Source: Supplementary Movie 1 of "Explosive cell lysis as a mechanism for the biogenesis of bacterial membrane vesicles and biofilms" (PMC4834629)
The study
The authors film living biofilms of the bacterium Pseudomonas aeruginosa to find out where extracellular DNA and other material outside the cells come from.

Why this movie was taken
It is part of the basic description of extracellular DNA in wild-type biofilms. Strain PAK was grown as an interstitial biofilm, a thin layer of cells spreading between a coverslip and nutrient medium set with gellan gum, usually for 4-6 h at 37 °C before imaging. The medium contains TOTO-1 (green), a DNA stain that does not enter cells with intact membranes, so it reports DNA accessible outside cells or in cells with damaged membranes. Left panel: phase contrast, showing the cells. Right panel: widefield TOTO-1 fluorescence, apparently of the same field. Scale bar 2 µm. The file has 14 frames; the caption says time is shown in minutes and seconds, but no clock is visible in the frames checked, so the interval is not known.

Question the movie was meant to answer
Does extracellular DNA appear in this field, and if so where and when, and what do the cells at that place look like over the movie?

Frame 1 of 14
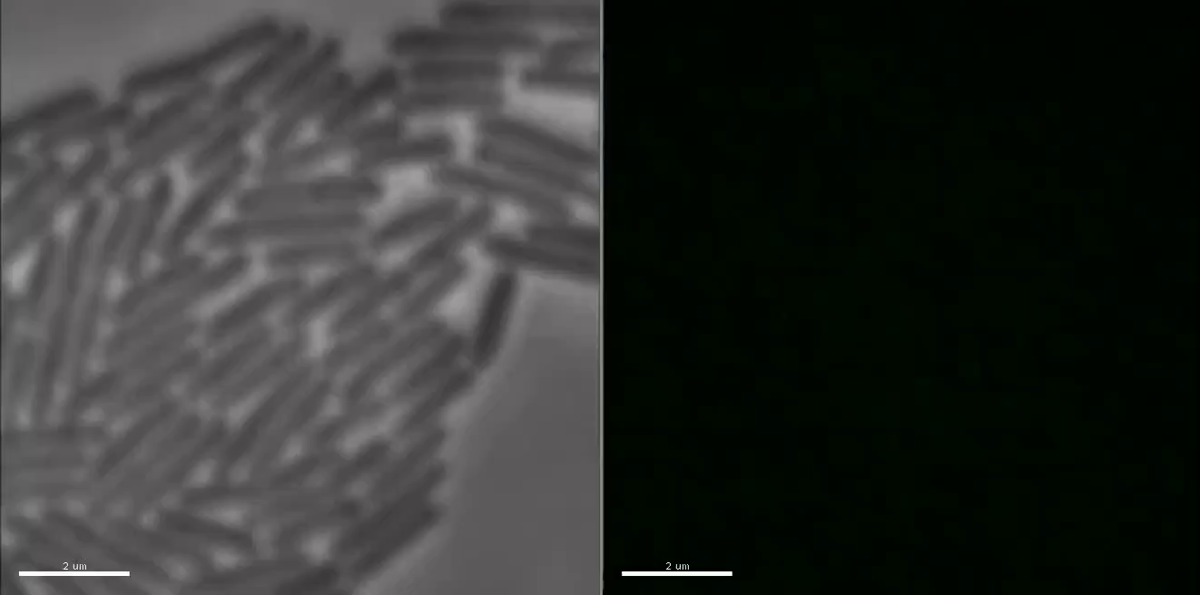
A single layer of P. aeruginosa is spreading between glass and gellan-set medium, and at this moment its cells appear intact, with no DNA exposed to the stain. In this species, colonies in such interstitial spaces are known to expand mainly by twitching: type IV pili extend, attach and retract, pulling rods along in rafts. Extracellular DNA is known to help bind and align the cells, yet a bacterium normally keeps its chromosome behind an inner membrane, a peptidoglycan wall that holds the rod shape against turgor, and an outer membrane. DNA could get out if a cell breaks open, or perhaps by secretion or in vesicles. TOTO-1 helps separate these routes, because it brightens on binding DNA but is kept out by sound membranes.

Here the rods are uniformly phase-dark, so their dense cytoplasm is still retained, and they lie side by side in aligned packets with small cell-free gaps, bordering open medium. None is visibly rounded or emptied. TOTO-1 shows nothing above background, either in the gaps or over the cells, so any DNA already present is below detection. This gives a clean baseline: if signal appears later, the cell at that spot can be traced back to its present shape.

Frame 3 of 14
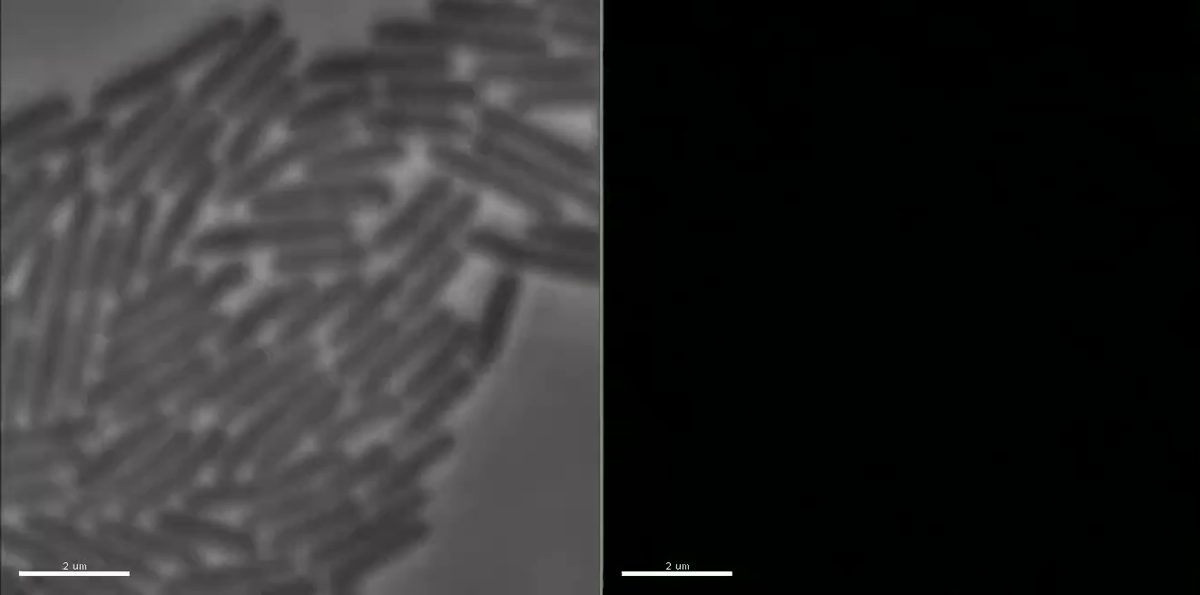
The rods are rearranging inside the raft while keeping their envelopes intact. In the packets near the upper margin, cells slide mostly along their long axes past neighbours, and a group of horizontal rods shifts toward the raft interior. Between the packets, some cell-free gaps narrow and others open. The lone rod at the edge of the open medium stays almost in place, and that border barely advances, so this is mainly internal reshuffling rather than expansion.

Type IV pili pulling on the surface or on neighbouring cells probably drive the sliding, with side-by-side packing steering each rod lengthwise. Growth could also push cells along, but the uneven movement of neighbours fits pulling better; without a known frame interval, speed cannot settle it.

TOTO-1 still reports no accessible DNA, and no rod has rounded or lost its dense contents. Movement and contact at this level are therefore not visibly breaking cells open.

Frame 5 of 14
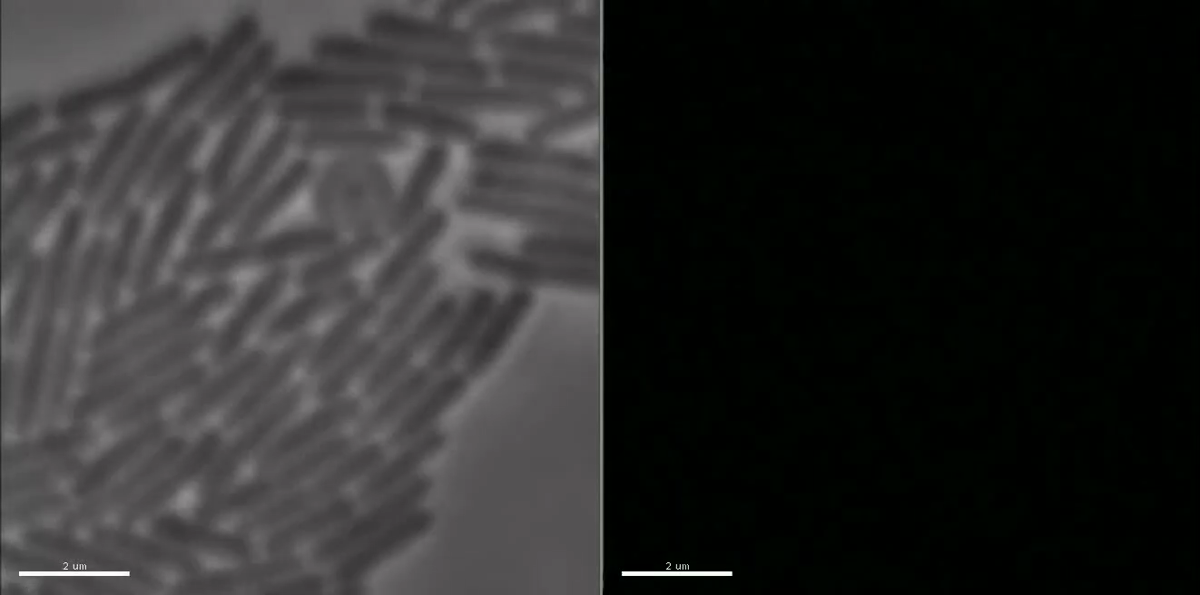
One cell has lost its rod shape while still keeping its DNA from the stain. Where horizontal rods lay in the upper raft at the previous time point, a round cell about three rod-widths across now sits. It appears within a single frame step and barely changes over the next. It is too wide to be a rod standing on end, though the conversion itself was not caught, so the parent rod cannot be named with certainty.

A rod becomes a sphere when its peptidoglycan no longer resists turgor. Probably the wall has been cut, for instance by a wall-degrading enzyme such as a phage-type endolysin, leaving membranes to hold the contents. The cell is paler than the rods, consistent with swelling and diluted cytoplasm, but its outline is continuous and TOTO-1 stays dark there, so the membrane barrier probably still holds. Surrounding rods stay intact and keep rearranging, which argues against a stress shared by the whole raft.

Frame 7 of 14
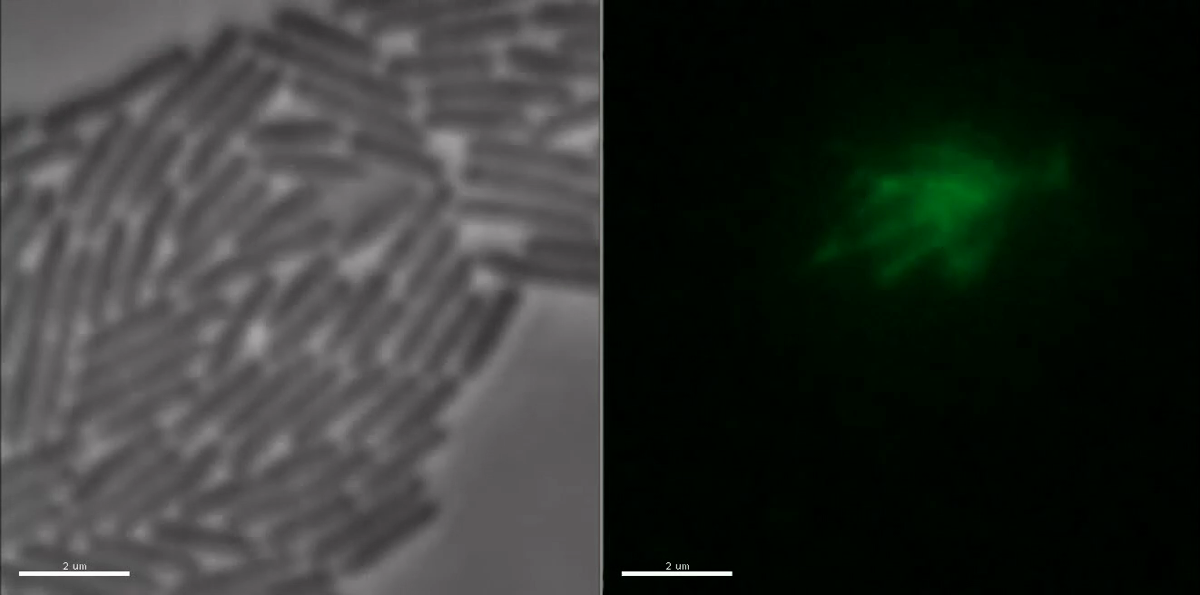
The round cell has burst, and its DNA is now outside, spread among its neighbours. Within one frame step the sphere disappears and TOTO-1 lights up at the same spot, so its membranes failed soon after the shape change. Without a wall to take the load, turgor probably stretched them until they tore. A faint grey patch, probably leftover contents, remains there while intact rods close into the vacated space.

The DNA reaches roughly 1–2 µm beyond the cell's former outline, so the patch is nearly 5 µm long, and its streaks run along neighbouring rods in the gaps between them. This fits a chromosome expelled through narrow channels between packed cells better than DNA stained inside a leaky cell. Most of this spread is already there when the DNA is first seen; over the next frame its outline changes little while the total signal nearly doubles, probably as more dye binds or the DNA loosens. Surrounding rods stay phase-dark, and no other source appears, so a single cell's explosive lysis accounts for the DNA detected here, without needing secretion from living neighbours.

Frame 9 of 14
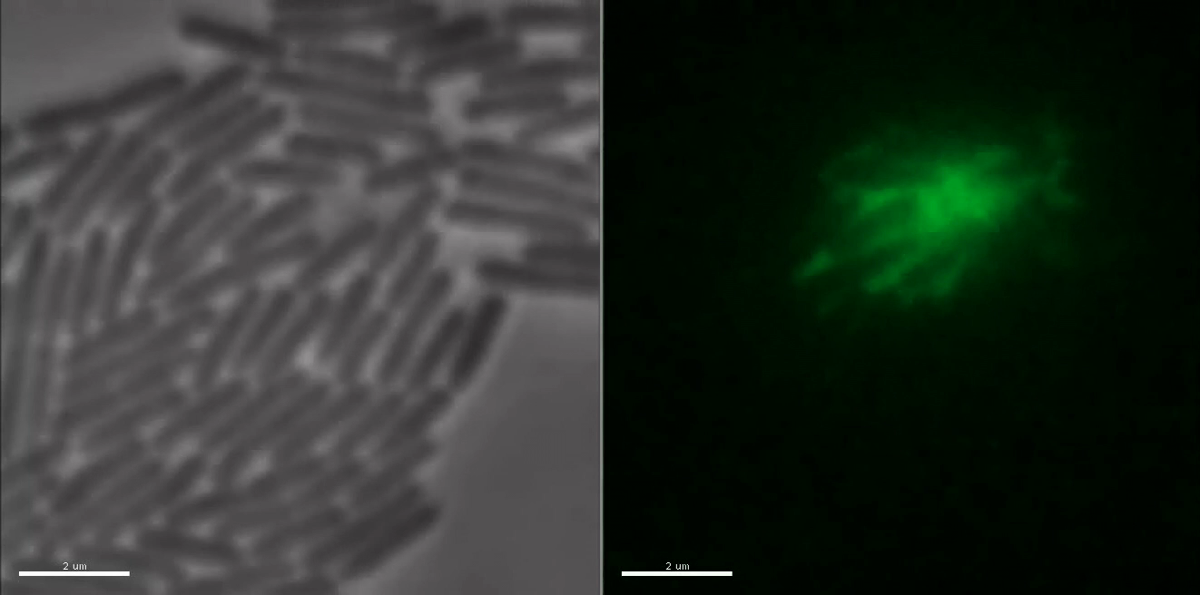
The released DNA is settling into a persistent network between living cells, and its strands are being carried along by the rods they lie between. The brightest mass stays at the burst site, while the tip of the longest strand moves outward by about 0.35 µm; the diagonal rods beside that tip shift the same way by about 0.4 µm. This match suggests that rods moving away from the burst site draw the strands out, by adhesion or simply by trapping. TOTO-1 brightens strongly at first and then only slightly, probably as dye reaches more sites while the chromosome, freed from cytoplasmic crowding and packaging proteins, loosens.

Short fragments would be expected to diffuse away and blur, so this persistence suggests long, tangled DNA held between the cells. Its strands follow the diagonal rods on one side and fork near the gap between packets on the other. Meanwhile one rod reaches out at the upper margin, and the grey remnant shrinks as neighbours press in. These neighbours stay phase-dark, and no second source of DNA appears, so the burst has not visibly spread.

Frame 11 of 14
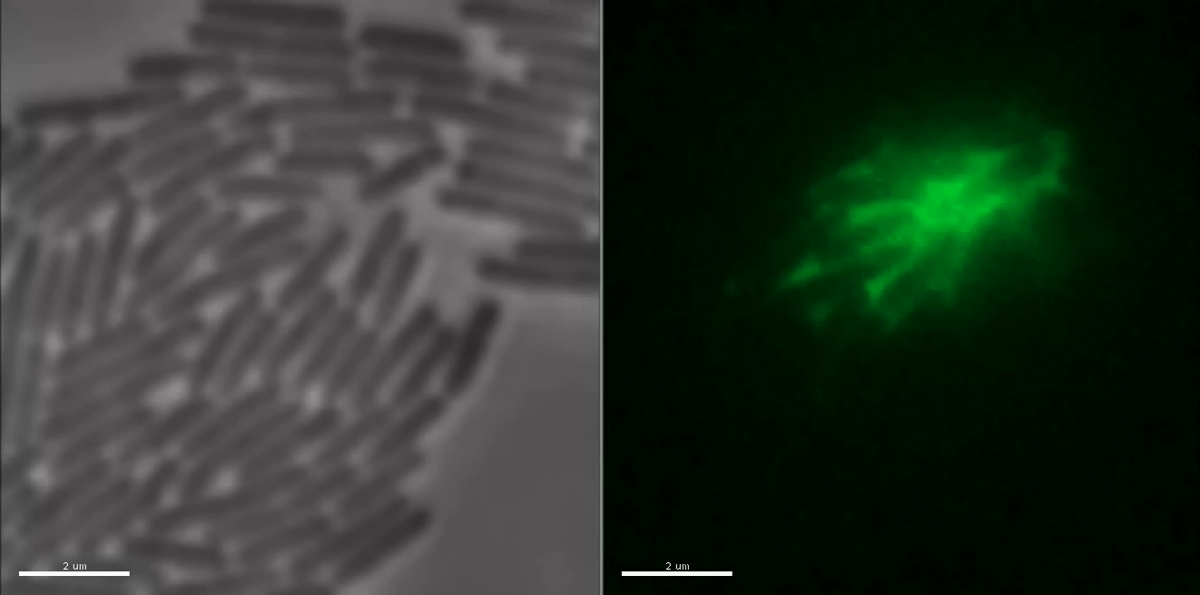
The released DNA is staying anchored at the burst site while the living raft rearranges around it, and it now looks like a branched scaffold. The core keeps its place, and the strands on the diagonal-rod side sharpen and lengthen by a few tenths of a micrometre, in step with the rods beside them, so those moving rods probably draw the DNA out. TOTO-1 is still rising: the brightest part gains only about a fifth, but the total signal grows by roughly half, because the strands and their surroundings brighten too. Much of the DNA was therefore probably not yet fully opened or stained at the previous time point; slow dye binding and relaxation of the chromosome could both contribute.

Cells at the upper margin slide about a micrometre along their axes, while diagonal rods near the burst separate from the horizontal packet, widening the gap between them. The forked DNA end beside this gap becomes denser and clearer, and the DNA does not wash out into the space. The grey site itself remains open. No other cell rounds or exposes DNA.

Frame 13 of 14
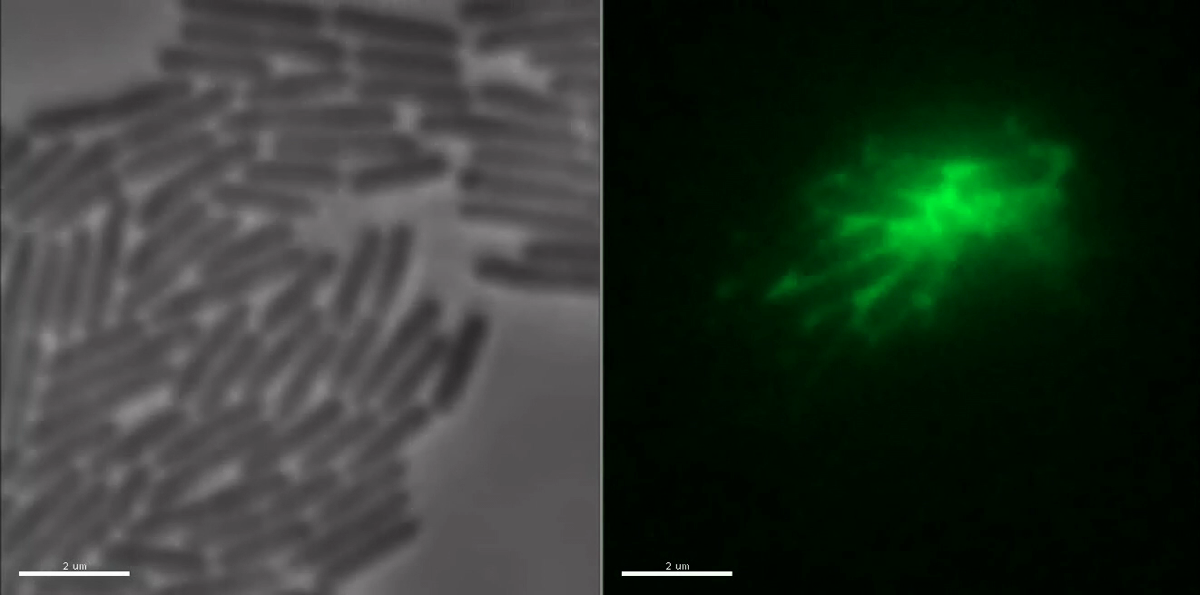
The released DNA is being deformed by the moving raft while staying lodged between the cells. Its compact core becomes an irregular, branched mass, mostly in the later part of the interval, just as an oblique rod beside the burst site swings into line with the horizontal packet. One bright lobe now reaches the junction near that rod's end, so the turning cell probably pulled or squeezed the DNA.

The diagonal rods back away from the horizontal packet by a few tenths of a micrometre, and the strands along them shift outward by a similar amount. That shared movement strengthens the earlier idea that DNA sticks to, or is trapped between, sliding cells, although it does not prove attachment. The far fork stays near the packet junction, so the DNA still spans the widening burst site. A faint haze of DNA now extends into that opening, brightening there far more than on the opposite side of the core, so some loose or unfocused DNA probably enters the space as the cells part. The neighbours remain phase-dark, and no second cell rounds or releases DNA.

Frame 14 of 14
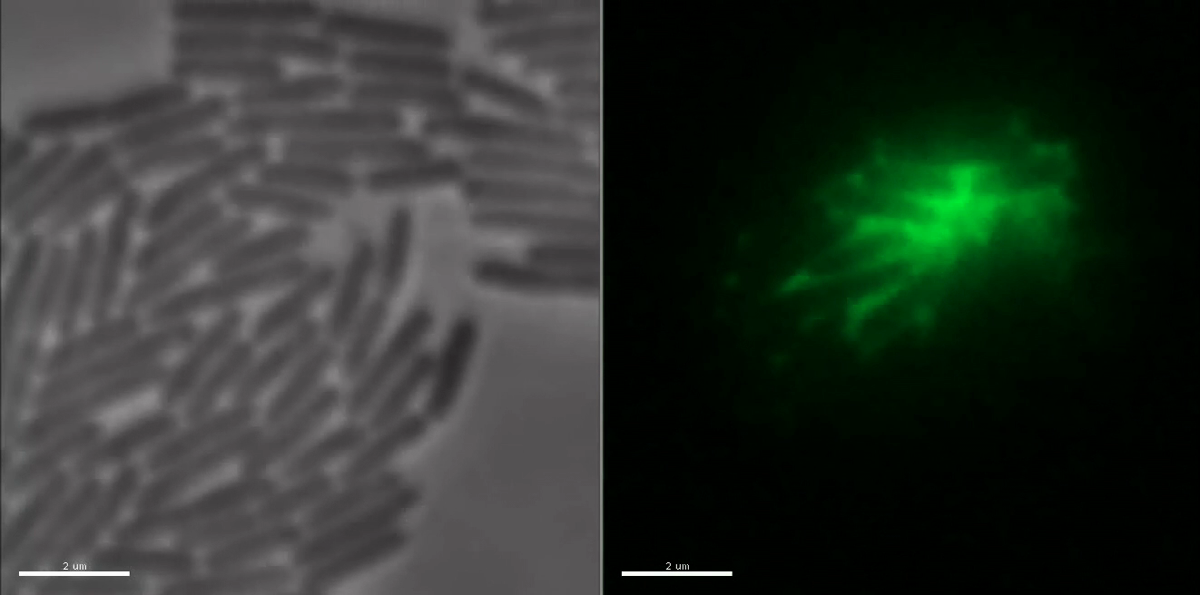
The released DNA is still being moved strand by strand by the living rods beside it, while its core stays lodged at the burst site. Two parallel rods beside the opening shear past each other: one slides into the space and its partner slips back into the raft. A small DNA knot near the retreating rod's inner end shifts the same way by about 0.3 µm, and a neighbouring strand moves outward with its own rods. The longest strand's tip instead draws back toward the core by about 0.2 µm, and the rods around that tip have reversed too, moving by the same amount in the same direction. The DNA thus follows its immediate neighbours even when they move in opposite directions, which fits strands held or trapped between cells better than diffusion or uniform relaxation. At the packet junction, the loop opens into separate tips.

TOTO-1 hardly brightens overall, so staining and unfolding have probably levelled off, although the haze in the opening still thickens a little. The neighbours remain phase-dark, and no second cell rounds or bursts. In this field, all the detected DNA traces back to one cell that rounded and then lysed. Its persistence between moving cells is consistent with a role as matrix, but the movie does not test whether it binds or guides them.

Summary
A spreading *P. aeruginosa* raft gained extracellular DNA when one cell lost its shape and burst. Times are frame numbers, because the interval is unknown. In frames 1–3, intact rods slid past one another, probably by type IV pilus twitching, and TOTO-1 detected no accessible DNA. In frames 4 and 5, a pale sphere about 1.6 µm across, or three rod-widths, sat among horizontal rods. Its wall had probably been cut, while its membranes still excluded the dye. In frame 6, the sphere had gone and DNA reached roughly 1–2 µm beyond its former outline, mostly within that one frame step, so turgor probably tore the unsupported membranes. The DNA sharpened into strands in the gaps between neighbouring rods. Its total signal kept rising, about threefold from frame 7 to frame 12, and then stayed nearly flat to frame 14. The core stayed near the burst site, while the strands were carried outward with the diagonal rods beside them; when some of those rods reversed in the last step, the longest strand drew back with them. The neighbours stayed phase-dark, and no second cell visibly rounded or burst.

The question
Yes. Extracellular DNA appears at one site in the upper raft, absent in frame 5 and present in frame 6, where a round cell had just been. Frames 1–3 show intact rods there, frames 4–5 the sphere with TOTO-1 still dark, frame 6 the burst, and frames 7–14 persistent DNA between living rods. The movie answers where, when and what the cells look like clearly for this field. It answers the source only partly: the match in place and time strongly supports lysis of one cell, but the parent rod was not caught rounding. One event cannot show how common this route is, and DNA below detection could come from elsewhere.

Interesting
1. The sphere excluded TOTO-1 before bursting, suggesting that wall failure precedes membrane failure. I am fairly confident of the order, less of the cause. Other work attributes such rounding in *P. aeruginosa* to the endolysin Lys, delivered by holins (PMC8131026), but nothing here reports it. Faster imaging with membrane and cytoplasmic markers, osmotic support, and deletion of Lys or the holins would test it.

2. DNA strands lie in the gaps along rods and move with them, outward for most of the movie and back again where the rods reverse. Living cells may comb and tension the DNA, by adhesion or by trapping it. I am fairly confident that they move it, but not that they bind it. Comparing pilus mutants, tracking cells and strands at finer time steps, and adding DNase I would test this.

3. Faint spots lie beyond the longest strands. One persists from frame 10 or 11 to frame 14, well above the noise, and more appear in the last two frames. They could be DNA fragments, parts of strands too thin to see, or vesicles carrying DNA from the burst. Noise is unlikely, but my confidence in what they are is low. Super-resolution imaging with a membrane dye, plus DNase I, would separate naked DNA from DNA protected inside vesicles.

